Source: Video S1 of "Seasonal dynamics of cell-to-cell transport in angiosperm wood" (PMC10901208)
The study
The authors load fluorescent dyes into stems of ash, maple and poplar and examine which living wood cells (xylem parenchyma cells) contain them, at different times of year and with an inhibitor of endocytosis. They also test how dye behaves between neighbouring living cells.

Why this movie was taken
It is the ash (Fraxinus excelsior) example of a fluorescence recovery after photobleaching (FRAP) test. A living transverse vibratome section of stem was incubated for 15 min in FM 4-64FX (25 µM for ash), a lipophilic dye that labels membranes (red; excited at 561 nm), then washed. After baseline scans, one whole target cell was bleached for 30 s with a 405 nm laser at full power, then scanned repeatedly in one plane with the baseline settings. In the paper's analysis, the target cell is outlined in white, an unbleached reference cell in green and a background region in blue; whether these outlines appear throughout the movie is not certain. The movie opens with a title card, followed by a single confocal view. Frame interval and scale are not stated for the movie.

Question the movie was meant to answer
What happens to the dye signal in the target cell after bleaching, compared with cells that were not bleached?

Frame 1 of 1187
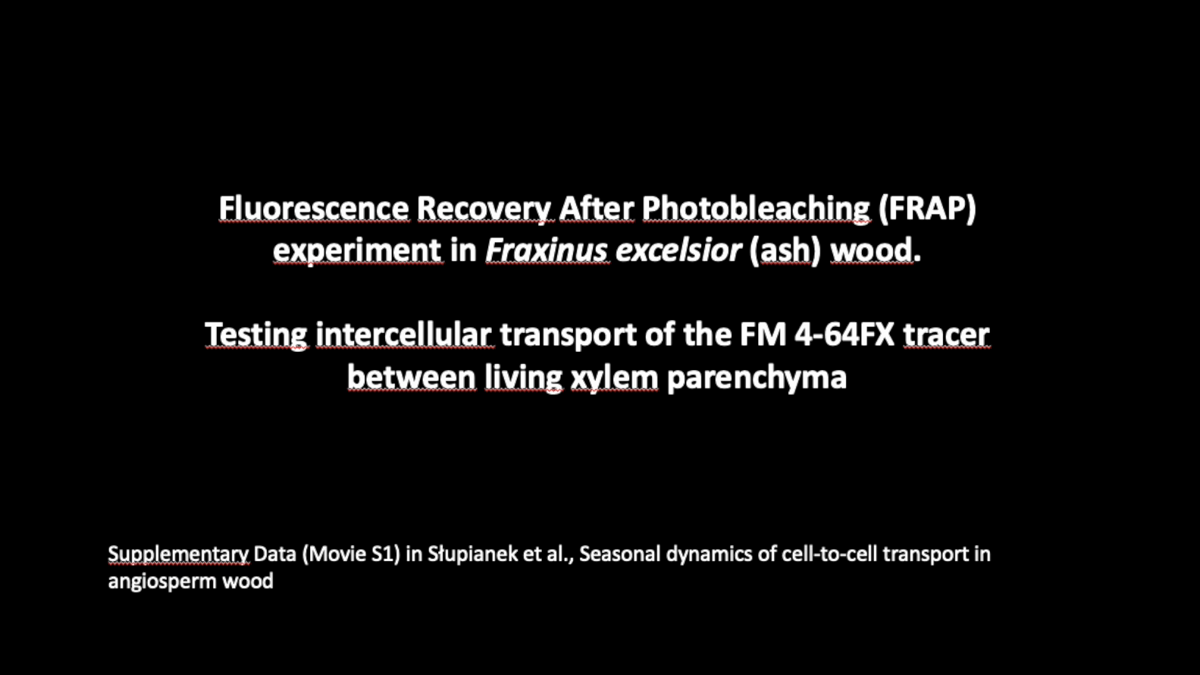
The living cells of ash wood are its xylem parenchyma: ray cells running radially and axial cells running along the stem, many of them beside vessels. They form a connected network among dead vessels and fibres, storing starch, exchanging water and solutes with vessels through pits, and sharing cytoplasm through plasmodesmata, which lie mainly in the pits between living cells (PMC8235782). FM 4-64FX inserts into the outer leaflet of the plasma membrane, fluoresces strongly only in a lipid environment, and in other plant cells crosses that membrane poorly, entering mainly by endocytosis and then labelling endosomes and later the vacuolar membrane.

The experiment will try to destroy the dye's fluorescence throughout one cell. If that succeeds, new dye must come from outside, either from neighbours, probably along membranes continuous through plasmodesmata, or from dye left in walls, which washing should have reduced. If parts of the cell above or below the imaged plane escape bleaching, they could also refill it. No recovery would suggest little exchange over the filmed period, although the intense 405 nm light could also injure the cell or close its plasmodesmata.

No cell is visible yet: the title card states only the aim, testing tracer transport between living parenchyma, so the tissue's starting state remains unknown.

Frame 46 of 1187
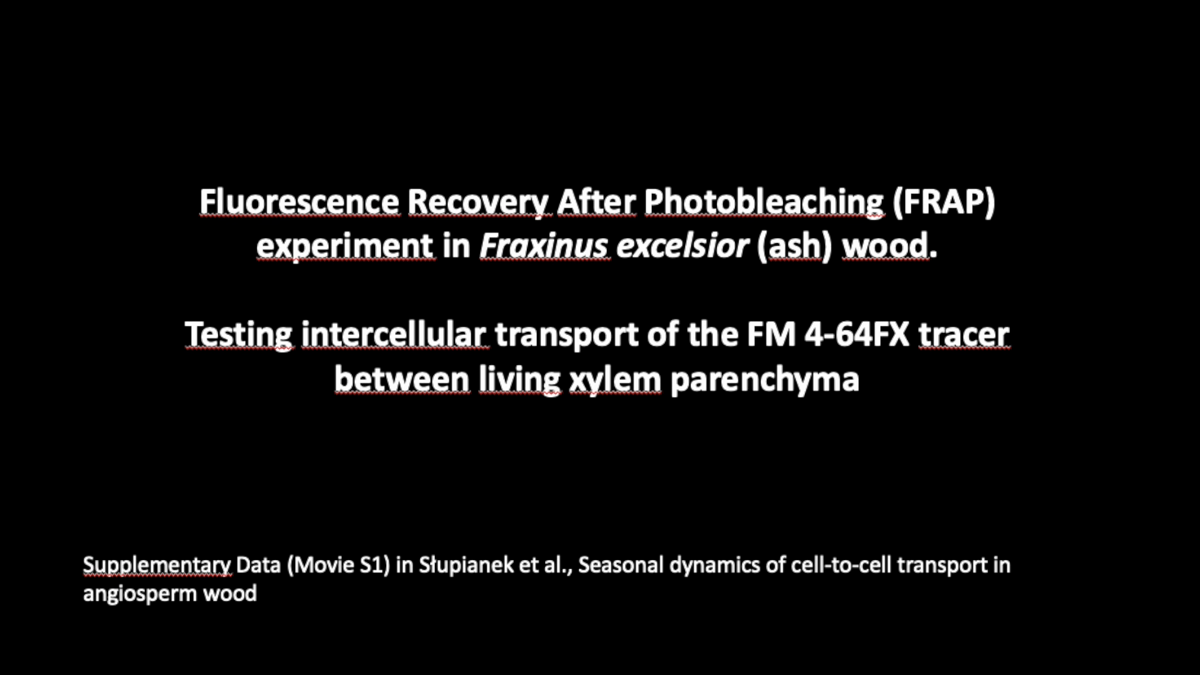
The parenchyma cells have not come into view: the title card is still on screen, so this interval records no dye movement, bleaching or cell response, and these frames do not count as experimental time.

The first confocal scans should show how the cells stood before bleaching. Dye confined to the cell edge would suggest that most of it remained in the plasma membrane or adjoining wall after the 15 min loading, whereas dye inside the cells would suggest uptake, probably by endocytosis, or leakage into cells injured by sectioning. That distinction matters because dye in the plasma membrane could reach a neighbour by lateral diffusion if the membrane lining the plasmodesmata permits it, while dye held on endosomes or the vacuolar membrane has no such direct path. An unbleached reference cell will be needed to separate true exchange from fading caused by repeated scanning.

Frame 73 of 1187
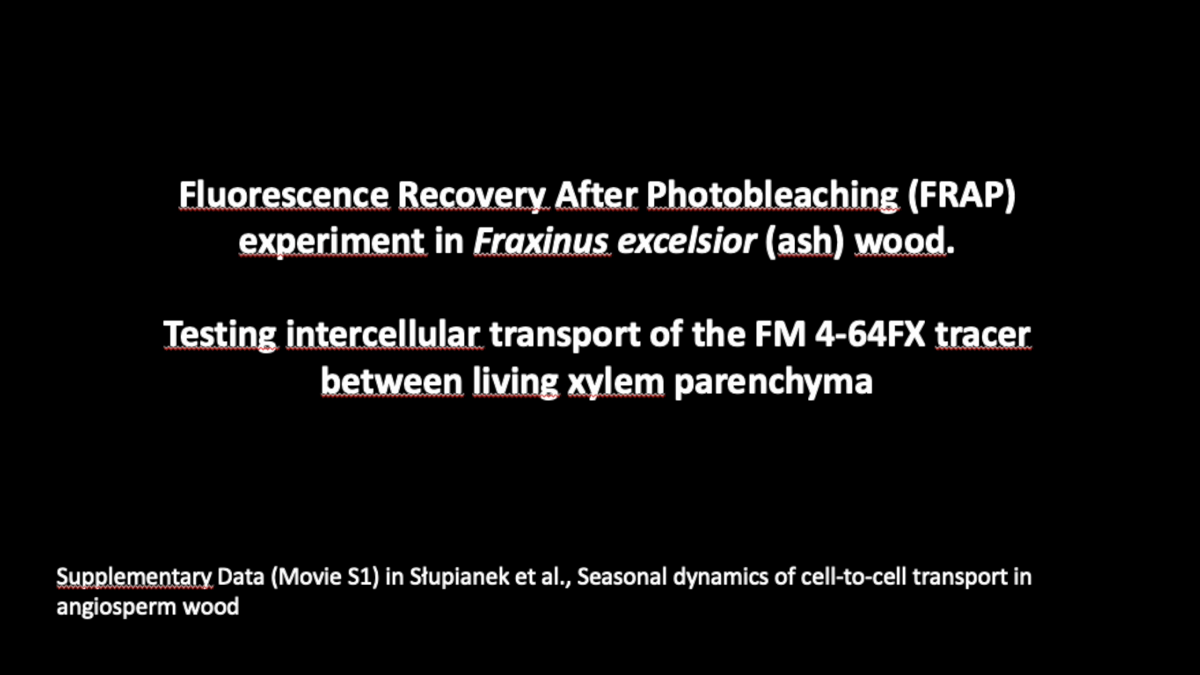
The ash parenchyma cells are still out of view behind the title card, so this interval says nothing about dye uptake, bleaching or exchange between cells, and the tissue's baseline remains unknown.

One point will matter once the cells appear. A transverse section cuts rays along their length, so neighbouring ray cells may lie end to end in the imaged plane, whereas axial parenchyma cells have their end-to-end partners above or below it. In wood generally, plasmodesmata are often most abundant in the end walls joining ray cells. A bleached ray cell could therefore probably refill from neighbours we can see, while an axial cell might draw dye from cells outside the plane, or have lost those partners to the sectioning blade.

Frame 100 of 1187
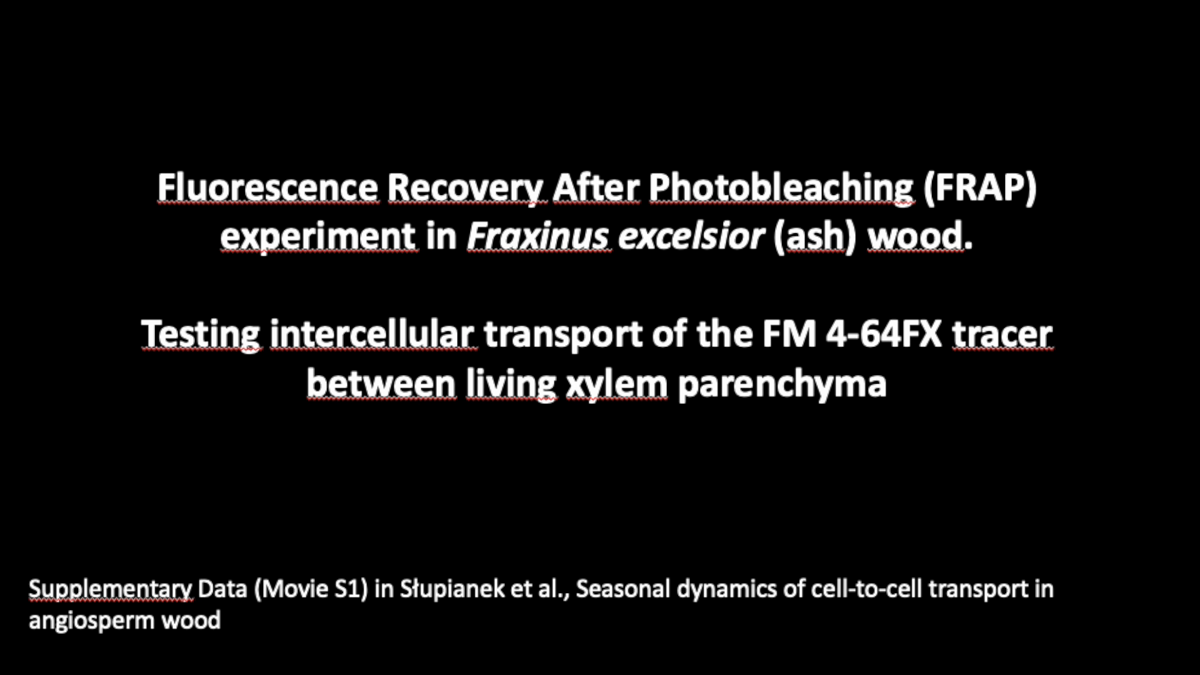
The ash parenchyma cells are still hidden behind the title card, so this interval shows no dye uptake, bleaching or recovery, and the tissue's baseline remains unknown.

The plasma membrane route raised earlier should be treated cautiously. Plasmodesmata join neighbouring plant cells through both the plasma membrane lining the pore and a strand of endoplasmic reticulum running through it. In FRAP work on cultured soybean root cells, lipid probes in the endoplasmic reticulum moved between neighbours, whereas probes confined to the plasma membrane did not do so detectably. Continuous membrane therefore does not guarantee that a lipid dye can cross. If ash parenchyma behaves similarly, FM 4-64FX held in the plasma membrane or on endosomes would probably refill a bleached cell slowly or not at all, even if its plasmodesmata were open to small soluble molecules.

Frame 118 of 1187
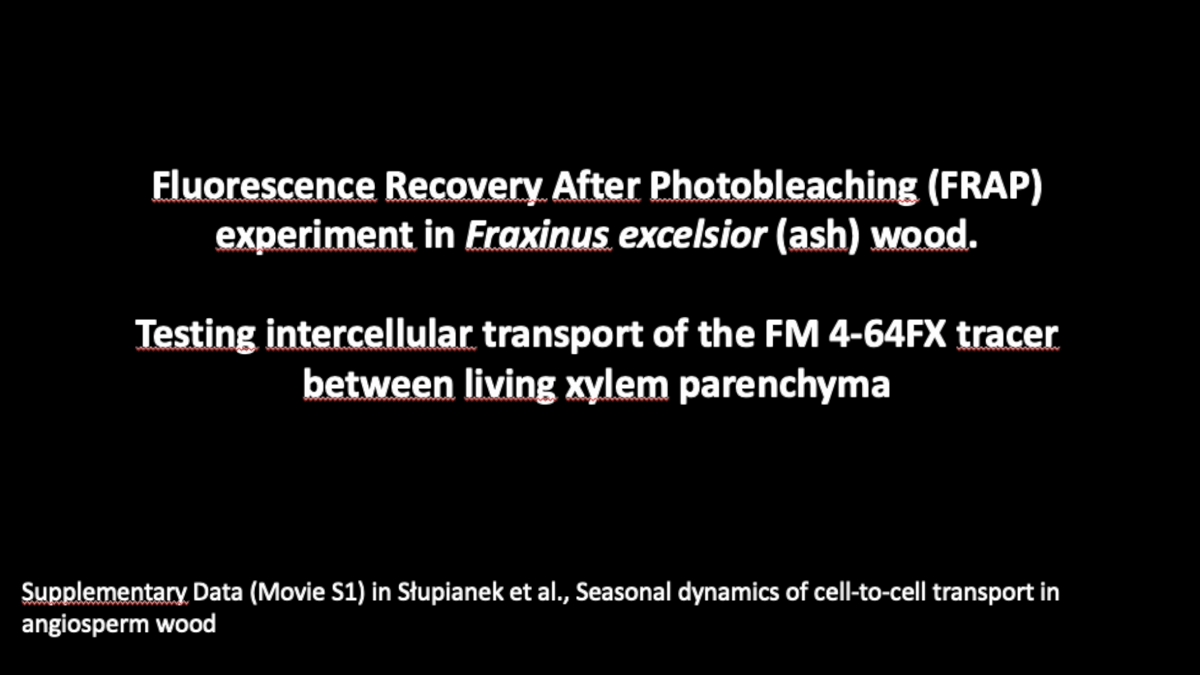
The ash parenchyma cells remain unseen behind the title card, so this interval shows no dye uptake, bleaching or exchange, and the tissue's baseline is still unknown.

The card's reference to seasonal dynamics raises one caution for later. In birch and poplar shoot apices, short days lead to callose and other material blocking plasmodesmata, and chilling reopens them before growth resumes. Whether ash wood parenchyma does the same cannot be judged here, and the card does not give the season in which this stem was sampled. Cutting may also matter, because wounding promotes callose deposition at plasmodesmata in many plant tissues. A bleached cell that stays dark could therefore reflect a seasonal or wound-induced closure as well as FM 4-64FX being held in membranes that do not exchange it, and this single-dye test probably cannot separate those causes.

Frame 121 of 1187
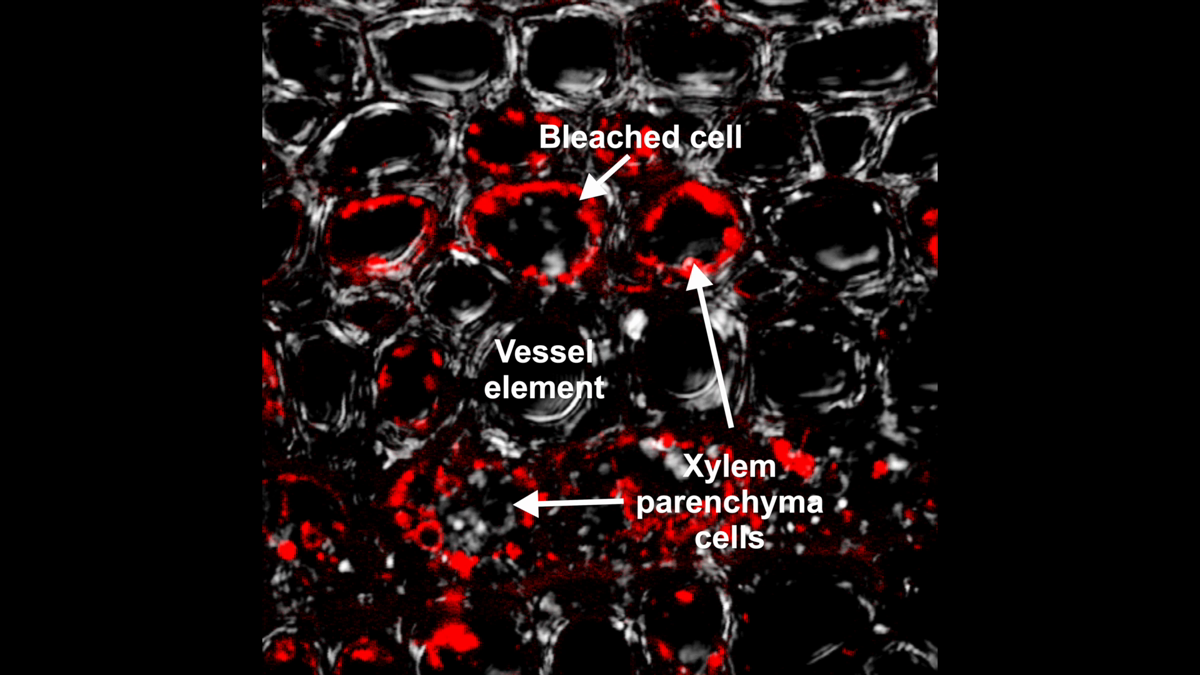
The living parenchyma cells have taken up and kept FM 4-64FX, while the labelled vessel element and most of the empty, thick-walled cells around it have not, as expected of dead conduits and fibres that lack membranes. This looks like the pre-bleach baseline, because the cell marked for bleaching is as bright as its neighbours.

The dye forms a thick, beaded layer just inside the wall, probably the thin cytoplasm pressed outward by a large unlabelled vacuole. Cells in the band beyond the vessel, probably a ray, also contain dye-filled bodies and small rings. This suggests that much of the dye has reached internal membranes, probably by endocytosis, although entry through cut cells remains possible. Such dye has no direct route through plasmodesmata.

The target is probably an axial cell. A labelled cell lies against it on the side away from the vessel, but its end-to-end partners would be out of plane.

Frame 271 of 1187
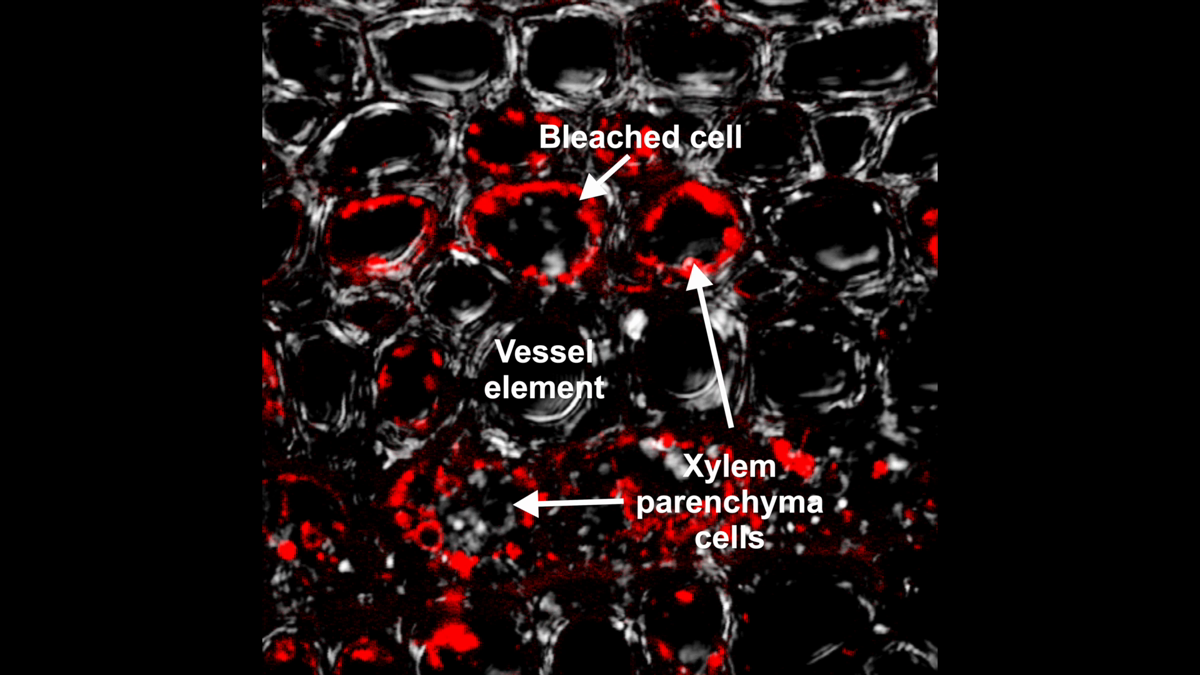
The parenchyma cells show no bleaching or dye redistribution in this interval: the target keeps its full FM 4-64FX layer, and its neighbours keep theirs in the same pattern. Even the small dye-filled bodies and rings in the probable ray, which should shift a little in living, streaming cytoplasm, hold exactly the same positions. This is therefore probably one baseline scan held on screen for the labels, and it cannot show that the organelles are immobile or that the dye is stable under repeated scanning.

The baseline does show that the target has possible donors in this plane. Besides the labelled cell on the side away from the vessel, dye-filled cells flank it on both sides in the same row. Whether pits with plasmodesmata connect them to it cannot be seen, but if they are left unbleached they will also reveal how much signal fades from scanning alone.

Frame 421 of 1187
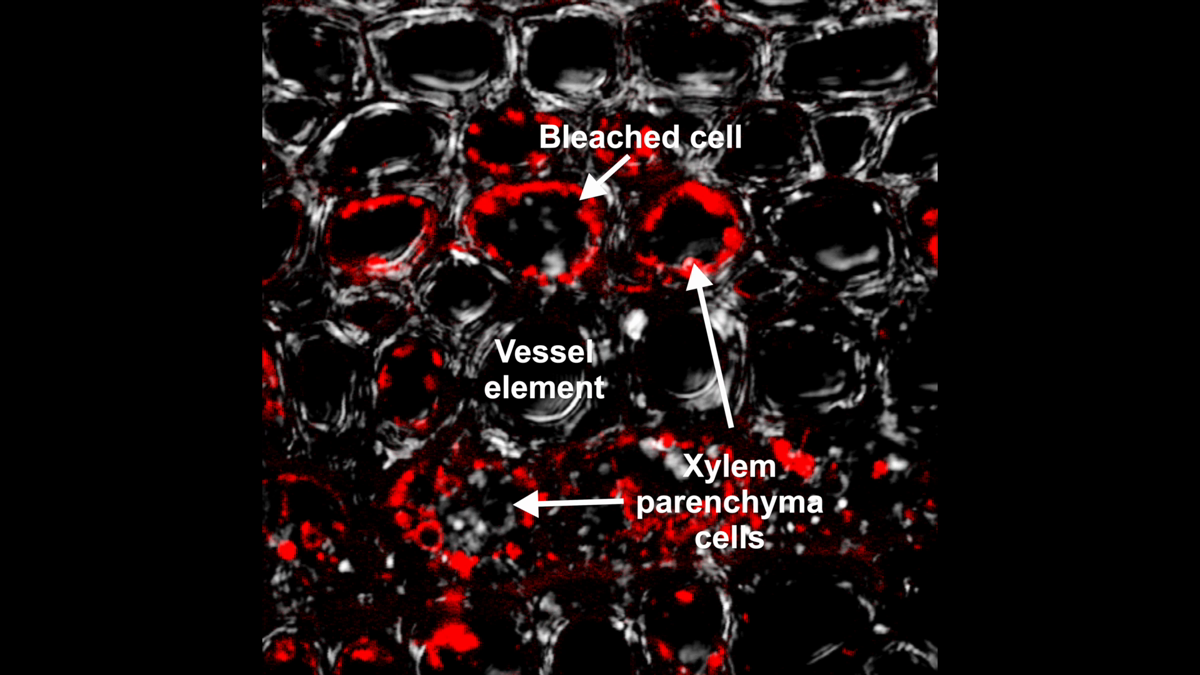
The parenchyma cells show no bleaching, recovery or dye movement: the target and its neighbours keep the same FM 4-64FX pattern, down to individual beads and rings. This is still probably the one held baseline scan, so it adds no evidence about dye stability or organelle movement.

The target's depth will matter when its recovery is read. If this is an axial cell, the plane shows only a slice across its length. The 405 nm beam also bleaches above and below focus, but weakens with depth in scattering wood, so dye deeper in the same cell may survive. Lateral diffusion in its own membranes, or streaming of labelled organelles, could then carry some dye back into view. A small recovery would therefore not by itself prove transfer from a neighbour, whereas a lasting dark cell would argue against rapid supply from either source.

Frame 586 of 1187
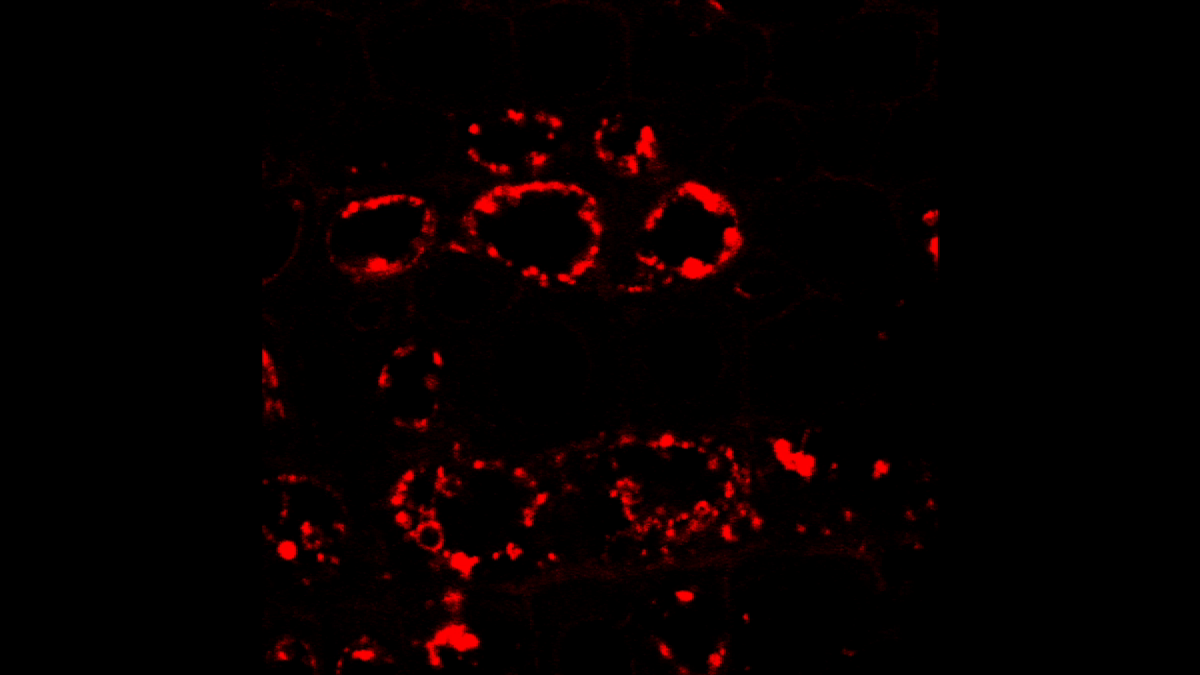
The target cell is still unbleached: its FM 4-64FX layer is as bright as in the two cells flanking it, so exchange between cells has not yet been tested. With the wall image gone, the dye in the living cells separates into discrete beads along the cell edge, most clearly in the two smaller cells on the side of the target away from the vessel. A thin, faint line persists between the beads in one flanking cell. Most of the signal is therefore probably on organelles or membrane clusters in the thin peripheral cytoplasm, with less in a smooth plasma membrane, although the dimmer display may hide weak membrane label.

The vessel and fibre walls show only faint outlines, from residual dye or lignin autofluorescence, so they probably hold little dye to refill a bleached cell. The large ring in the ray cell keeps its place, but whether this is a new scan is unclear, so organelle mobility remains untested.

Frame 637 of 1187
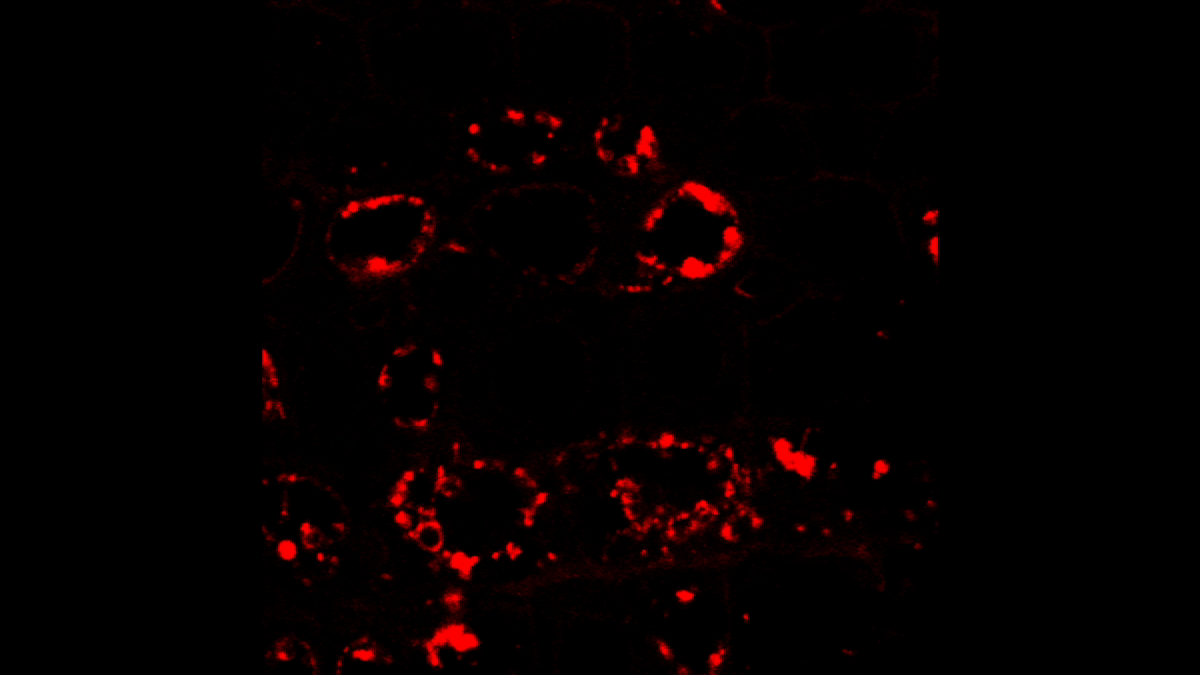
The target cell has lost about 90% of its FM 4-64FX signal, so the 405 nm bleach has happened and the exchange test has begun. A faint, broken ring remains where the beaded layer was, strongest on the vessel-facing edge, probably from incompletely bleached dye on the same peripheral membranes rather than from dye newly arrived. The cell's outline is unchanged, but that does not show that its cytoplasm or plasmodesmata escaped light damage.

The bleach was not confined to the target. The smaller labelled cell against its far side lost about 30% of its signal; the half facing the target fell by about half, the opposite half by only a tenth. The dimmer flanking cell lost about 14% beside the target and almost nothing on its other side. Stray bleaching light explains this graded, one-sided loss better than dye passing into the target, which is still dark. Cells farther away lost only 0–4%, so general fading cannot explain the target's loss, and the small far-side cell is not an unbleached reference.

In the ray cells a few small bodies change shape or brightness while most stay put, so this is a new scan. Slow organelle movement or a slight focus shift could explain those changes.

